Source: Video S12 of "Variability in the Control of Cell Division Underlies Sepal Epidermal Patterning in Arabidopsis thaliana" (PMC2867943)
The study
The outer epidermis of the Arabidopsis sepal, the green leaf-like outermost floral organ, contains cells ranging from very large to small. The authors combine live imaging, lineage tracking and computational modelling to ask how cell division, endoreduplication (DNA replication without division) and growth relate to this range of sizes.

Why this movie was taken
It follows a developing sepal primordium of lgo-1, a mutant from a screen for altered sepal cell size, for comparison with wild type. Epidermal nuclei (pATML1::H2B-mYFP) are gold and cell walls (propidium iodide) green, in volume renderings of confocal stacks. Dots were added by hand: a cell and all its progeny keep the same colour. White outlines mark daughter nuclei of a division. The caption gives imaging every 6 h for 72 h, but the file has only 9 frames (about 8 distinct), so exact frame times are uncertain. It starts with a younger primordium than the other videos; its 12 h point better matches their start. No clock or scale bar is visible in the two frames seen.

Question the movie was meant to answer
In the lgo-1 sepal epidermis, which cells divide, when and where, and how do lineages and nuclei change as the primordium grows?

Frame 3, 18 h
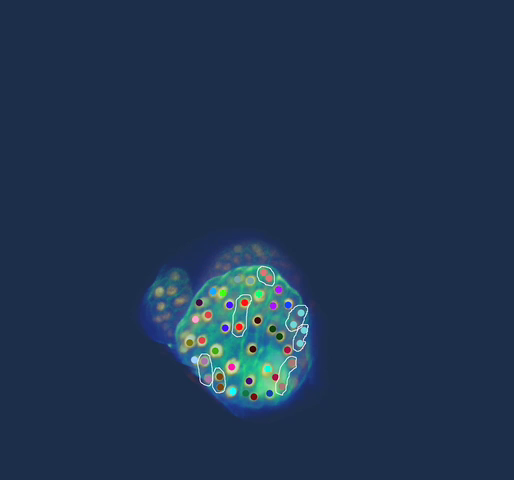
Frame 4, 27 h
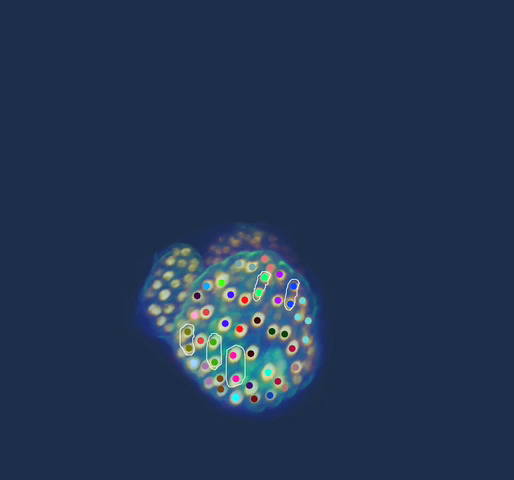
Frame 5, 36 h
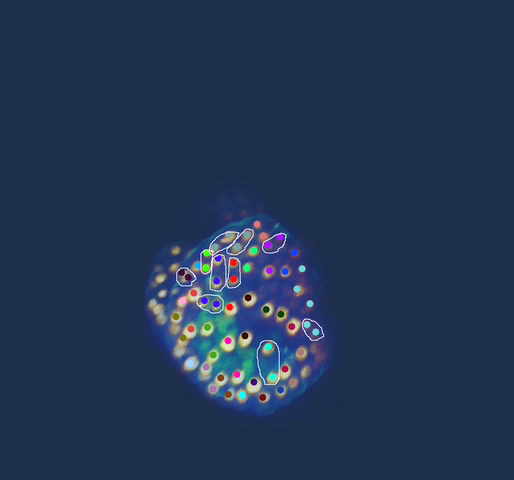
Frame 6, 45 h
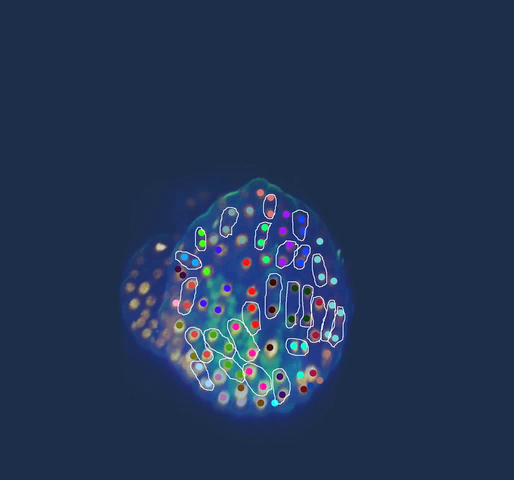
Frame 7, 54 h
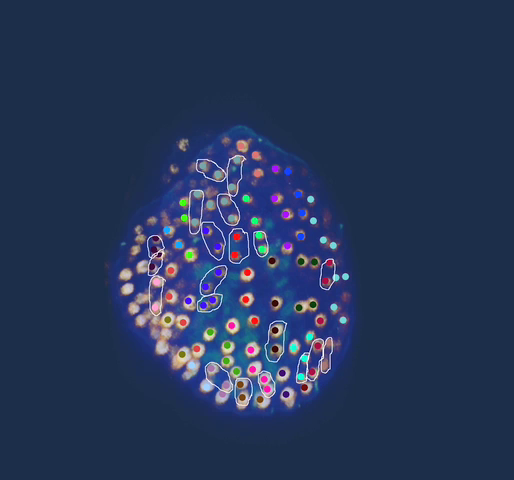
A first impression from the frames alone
Cells with the largest nuclei repeatedly go on to divide. Several nuclei that stood out as large while their cells were single were later replaced by outlined daughter pairs, including two upper cells of one lower-middle lineage that divided by 72 h. A long G2 is the simplest account. Return to mitosis after an extra round of DNA replication is possible but less likely. LGO is known to be a SIAMESE-family CDK inhibitor, so a weakened brake could turn would-be endoreduplicating cells into late dividers (inference). The daughters of the lower-middle cell at 72 h have nuclei close in size to their neighbours, which leans toward G2. Dots and variable brightness limit this comparison.

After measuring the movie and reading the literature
Large nuclei tend to divide next in lgo-1
In growing sepals of a plant mutant that lacks giant cells, cells with the largest nuclei tend to divide by the next picture (17 of the 24 largest did), which is what ordinary cells that have copied their DNA do before splitting, and the authors and later papers already explain it.

Not tested: DNA content, cycle-phase reporters, and the same score in wild type. The movies cannot give the first two; I did not do the third. The cause and any specificity to lgo-1 are therefore open.

What is seen is a tendency. I read dots and outcomes by eye and segmented the gold nuclei. Of the largest tenth of non-newborn cells, 17 of 24 divide by the next frame, against 16 of 59 in the smallest quarter. AUC is 0.63, or 0.65 against neighbours, p=0.0004 for each. In frame 8 the four largest non-newborn nuclei all divide by frame 9, and the two upper magenta cells grew over three frames first. Single intervals of the two other lgo-1 movies agree.

Several measurements go against a strong rule. Seven of the 24 largest did not divide. By raw area three of six intervals are not significant. Half-sepal scores range from 0.44 to 0.66, and in S14 only four of the ten largest divide. Twenty of 116 mothers were still newborn.

The dates need correcting. Figure 5G at 12-48 h matches movie frames 3 to 8-9, and the 72 h sepal in Figure 5F has more cells than the last frame. The file most likely spans 0-48 h at 6 h steps, so magenta cells divide about 12-18 h after birth.

Growth through S and G2 before mitosis explains this (inference). Mothers and non-mothers overlap, with a longer upper tail in mothers. A prolonged G2 is not shown: the authors propose faster S-phase entry with more cells in G2, and loss of SMRs speeds G2 in roots. That would-be endoreduplicating cells divide in lgo is published: the source reports delayed endoreduplication, and Meyer et al. state that lgo cells past the ATML1 threshold would still divide. Only the size-division score is left as new.

Division after extra replication stays possible. Four of 27 tracked mothers reach 1.8-2.3 times the frame median, and mother and daughter sizes correlate at 0.67. But area in a rendered, dotted image is not DNA content, and the mother-to-daughter check was too noisy, with three of 27 ratios below one. The wild-type exception named by the authors is 2.34 times its median; one crowded lgo-1 edge cell reaches 2.27. I rate this at 7%. The finding is real, ordinary and already explained.

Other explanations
(1) Mitosis after an extra replication (8C mother), about 8% for at least one cell. For: 4 of 27 tracked mothers are at 1.8-2.3x the frame median; upper magenta/green daughters (117-174 px) are about as large as neighbours (frame-9 median 125); mother and daughter sizes correlate, Spearman 0.67, p=0.0001, n=27. Against: regional size gradient, 12-18 h cycles in the magenta lineage, mother/daughter ratio no clearly different from other cells. Not tested: DNA content. (2) Rendering artefact, lower nuclei brighter and so larger: contributes; AUC stays 0.65 after neighbour normalisation, but falls to 0.54 in the last two intervals. About 5% as the whole explanation. (3) Prophase swelling: the bright cyan nucleus in S14 frame 8 may be one; 1 example, part of the G2/M account.

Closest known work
Nearest: PMC5333958 (Meyer 2017, opened, passages read): live imaging of lgo-2 sepals, ploidy called from nuclear area, and the statement that cells past the ATML1 threshold in G2 'would still divide because they are unable to endoreduplicate'. Same: would-be endoreduplicating cells divide instead. Differs: allele and reporter. Left as new: only the area-versus-next-division score in lgo-1, a measurement rather than a new phenomenon. PMC2867943 (source, opened): same movie, G2 account of 4C, delayed endoreduplication. PMC9505245 (Yamada 2022, passages read): SMRs retard G2 in roots, opposing a long G2 in lgo; says sim/smr1 cells become multicellular through ectopic division. PMC12599956 (passages read): endoreduplicating cells almost never re-enter mitosis; lgo-2 leaf cells keep dividing. PMC10680605 (passages read): growth of lgo sepals. PMC9481972 (search opening only, not opened): cell size predicts division in the shoot meristem, 76% accuracy.

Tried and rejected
Time axis 0-72 h: rejected from Fig. 5F-G. Pure position/brightness artefact: not sufficient overall (neighbour-normalised AUC 0.65), though the score falls to 0.54 in the last two intervals. Mother/daughter ratio as a ploidy test: failed, 0.67-3.3, 3 of 27 below 1. Half-sepal split of frames 7 and 8: 0.65, 0.47, 0.44, 0.66, no consistent region. Wild-type comparison: only one outlier sized at S3 frame 9 (2.34x median); its frame-12 daughters failed in segmentation. Checks stopped on script or file errors; a check had printed its AUCs, the rest was rerun in checks.

